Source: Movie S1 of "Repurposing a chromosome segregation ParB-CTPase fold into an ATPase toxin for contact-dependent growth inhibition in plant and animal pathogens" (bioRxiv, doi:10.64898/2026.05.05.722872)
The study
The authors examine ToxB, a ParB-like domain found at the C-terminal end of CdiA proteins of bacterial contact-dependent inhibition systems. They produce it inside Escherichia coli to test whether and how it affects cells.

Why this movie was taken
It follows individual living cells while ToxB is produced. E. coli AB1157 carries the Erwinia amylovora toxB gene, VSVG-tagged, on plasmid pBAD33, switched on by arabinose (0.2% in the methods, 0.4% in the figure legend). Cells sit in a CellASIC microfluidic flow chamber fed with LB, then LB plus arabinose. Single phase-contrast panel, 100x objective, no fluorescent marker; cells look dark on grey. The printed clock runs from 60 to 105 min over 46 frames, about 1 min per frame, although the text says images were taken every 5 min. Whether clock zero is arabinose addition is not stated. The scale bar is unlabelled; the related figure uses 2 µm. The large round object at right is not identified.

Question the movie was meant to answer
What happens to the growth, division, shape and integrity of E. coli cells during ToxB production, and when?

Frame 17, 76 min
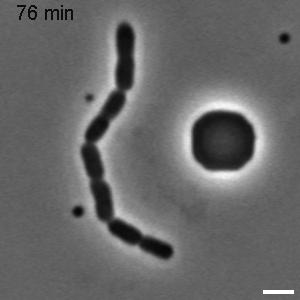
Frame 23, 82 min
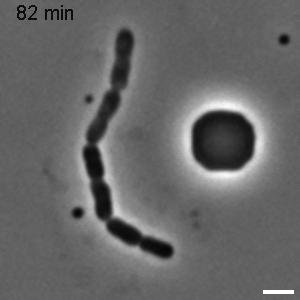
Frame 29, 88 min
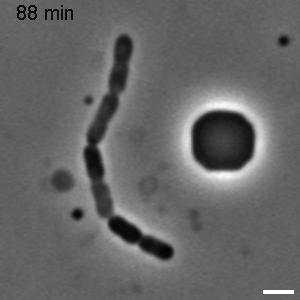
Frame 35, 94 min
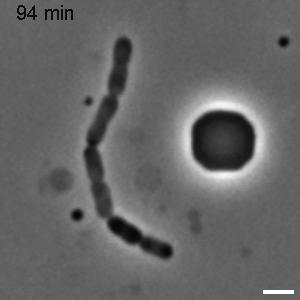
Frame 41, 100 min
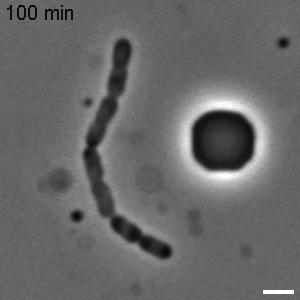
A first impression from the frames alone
Clefts of similar width give opposite sister behaviour: paired loss in two pairs, separate loss in two. Frames: both halves of the first and second pairs pale within about a frame, whereas the sisters of the third and last pairs fail several frames apart. The second pair's cleft looks about as deep as those of the third and last pairs. Inference: outer cleft width does not report whether the cytoplasm has been partitioned. Density loss here works as an accidental test of septal closure, suggesting some septa sealed inside an envelope that never pinched in. Alternatively, the synchronous sisters merely had matched damage.

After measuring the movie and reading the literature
Linked sister bacteria that leak together or apart
In one chain of E. coli making the toxin ToxB, two of four joined sister pairs lost their contents together and two lost them one sister at a time; leaking apart suggests the wall between those sisters was already sealed, but leaking together does not show that it was open.

No test of the septum itself is possible here: nobody photobleached or sectioned these cells, so whether a division wall was open or sealed is inferred from when sisters leak.

E. coli making ToxB grow into a chain of four cells, each with a half-formed cleft, and then lose their contents. The first reader saw both halves pale together in two cells and apart in two, and inferred that outer cleft width does not say whether the cytoplasm is divided.

The timing is real in all four pairs. Pair 1 pales at frame 20 and pair 2 at 22-23; pair 3 pales at 26 and 31, pair 4 at 34 and 38. Fig. 6A shows the same images five minutes apart, so the movie's clock is wrong fivefold. The lags are about 20-25 min, and 'together' means within five.

The width claim is weaker. Relative widths fall from about 0.8 to 0.74, 0.66 and 0.62 down the chain. Pairs 2 and 3 differ by less than light microscopy resolves, yet the synchronous pairs are the two shallowest.

In Movie S2, with a red cytosolic protein, seven of 12 hand-picked pairs lose colour together and five apart. No shallow pair in either movie fails apart (0 of 5, against 7 of 11 deeper ones; p about 0.03, post hoc). Deep clefts do both. Two joint pairs caught mid-loss hold unequal colour across the cleft, B2/B3 about 90 against 6, so sisters that look partitioned can fail together, perhaps because kin share damage.

The inference is thus one-sided. Failing apart suggests the septum had sealed, or narrowed enough to stop exchange, because soluble protein otherwise equalises in seconds (established knowledge). Failing together is ambiguous; in the main chain all four synchronous halves belong to one family.

Whether pairs 3 and 4 sealed behind an unpinched envelope is less certain. It rests on two pairs, with widths measured several frames before failure and inflated by blur, and S2 does not repeat it: all five pairs that failed apart there had deep clefts.

The source paper reports chaining and lysis and shows unequal loss along chains (Fig. S4A, S4E), but no retrieved passage discusses septal closure. The principle is known: final closure in E. coli is invisible in phase contrast (PMC5345879), and E. coli lacking envelope-hydrolase activators compartmentalise without pinching the outer membrane (stated in PMC5607218). What is left is a small, untested case in ToxB chains. Unsaturated mCherry at seconds per frame, or photobleaching across clefts, would settle it.

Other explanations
1. Matched damage in sealed sisters (kin, same toxin dose and age). For: B2/B3 and C3/C4; the upper four compartments are one family and all fail at frames 20-23, and within that family 1 of 3 pairings gives the sister match. Against: sisters A3/A4 differ by 19 frames; over all eight compartments only 3 of 105 pairings match, ignoring kinship. About 50% for P2, 40% for P1.
2. Cleft width alone predicts behaviour. For: perfect order in 4 of 4 main pairs; pooled p=0.019; all 5 separate S2 pairs are deep. Against: S2 deep clefts at 0.31-0.33 (B2/B3, C3/C4, F1/F2) failed together while H and I at 0.27-0.31 failed apart; C1/C2 at 0.54 failed together though P3/P4 at 0.60-0.67 failed apart. About 15%.
3. Failure spreading down the chain. For: pair order 20, 22, 26-31, 34-38. Against: in pairs 3 and 4 the lower sister fails first; S2 chain A is irregular (A4 23, A2 36, A1 39, A3 42). About 10%.
4. Halo, focus or exposure artefact. Against: single-compartment steps beside dark sisters, and mCherry repeats both behaviours. A surviving cell does darken beside a pale one (3a 25 to 13), probably partly halo. Under 3%.
5. A nearly closed neck, too narrow for fast exchange, instead of a sealed septum. Imaging cannot exclude it; the surviving sister shows 0.06 loss or less in the three frames before its own failure. About 12%.

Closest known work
Nearest, opened: PMC5345879 (passages). In dividing E. coli mutants with misplaced septa, the septum narrows to a channel far below ~250 nm that stops HupA-mCherry exchange, and its final closure cannot be detected in phase contrast. Same: optical outline does not report final partition. Differs: no toxin, no lysis read-out.
PMC5607218 (passages): Caulobacter ftsE chains keep continuous cytoplasm through very thin necks; it also states that E. coli lacking EnvC and NlpD, or all four LytM factors, complete inner-membrane fusion and compartmentalisation while struggling to constrict the outer membrane. Same: outline and closure dissociate both ways. Differs: genetic causes.
PMC5603902 (passages): phase-contrast constriction timing; Z-ring constricts faster than the envelope; no partition assay.
Not opened, search results only: PMC5533458 (NlpD and outer-membrane invagination), PMC12440217 (daughter separation).
Left as new: only staggered lysis as a partition read-out in ToxB-induced chains, 2 of 4 pairs here and 5 of 12 in S2. Searches found no such use, within title and abstract search only.

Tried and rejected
First region placement missed the cells and was discarded; the second was checked on overlays. Straightened traces lose the chain end after frame 20, so only early cleft widths and fixed regions were used. Comparing mCherry between sisters before failure was rejected because the overlay is saturated near 245; F1/F2 (about 86 versus 71 mid-loss) and D (a ramp, not a step) do not decide either way. S2 ratios of 0.0 (A1/A2, E1/E2) mean the cleft never fell below threshold, not true zero width. S2 pairs were picked by eye and sisterhood was not traced for all; statistics are descriptive.

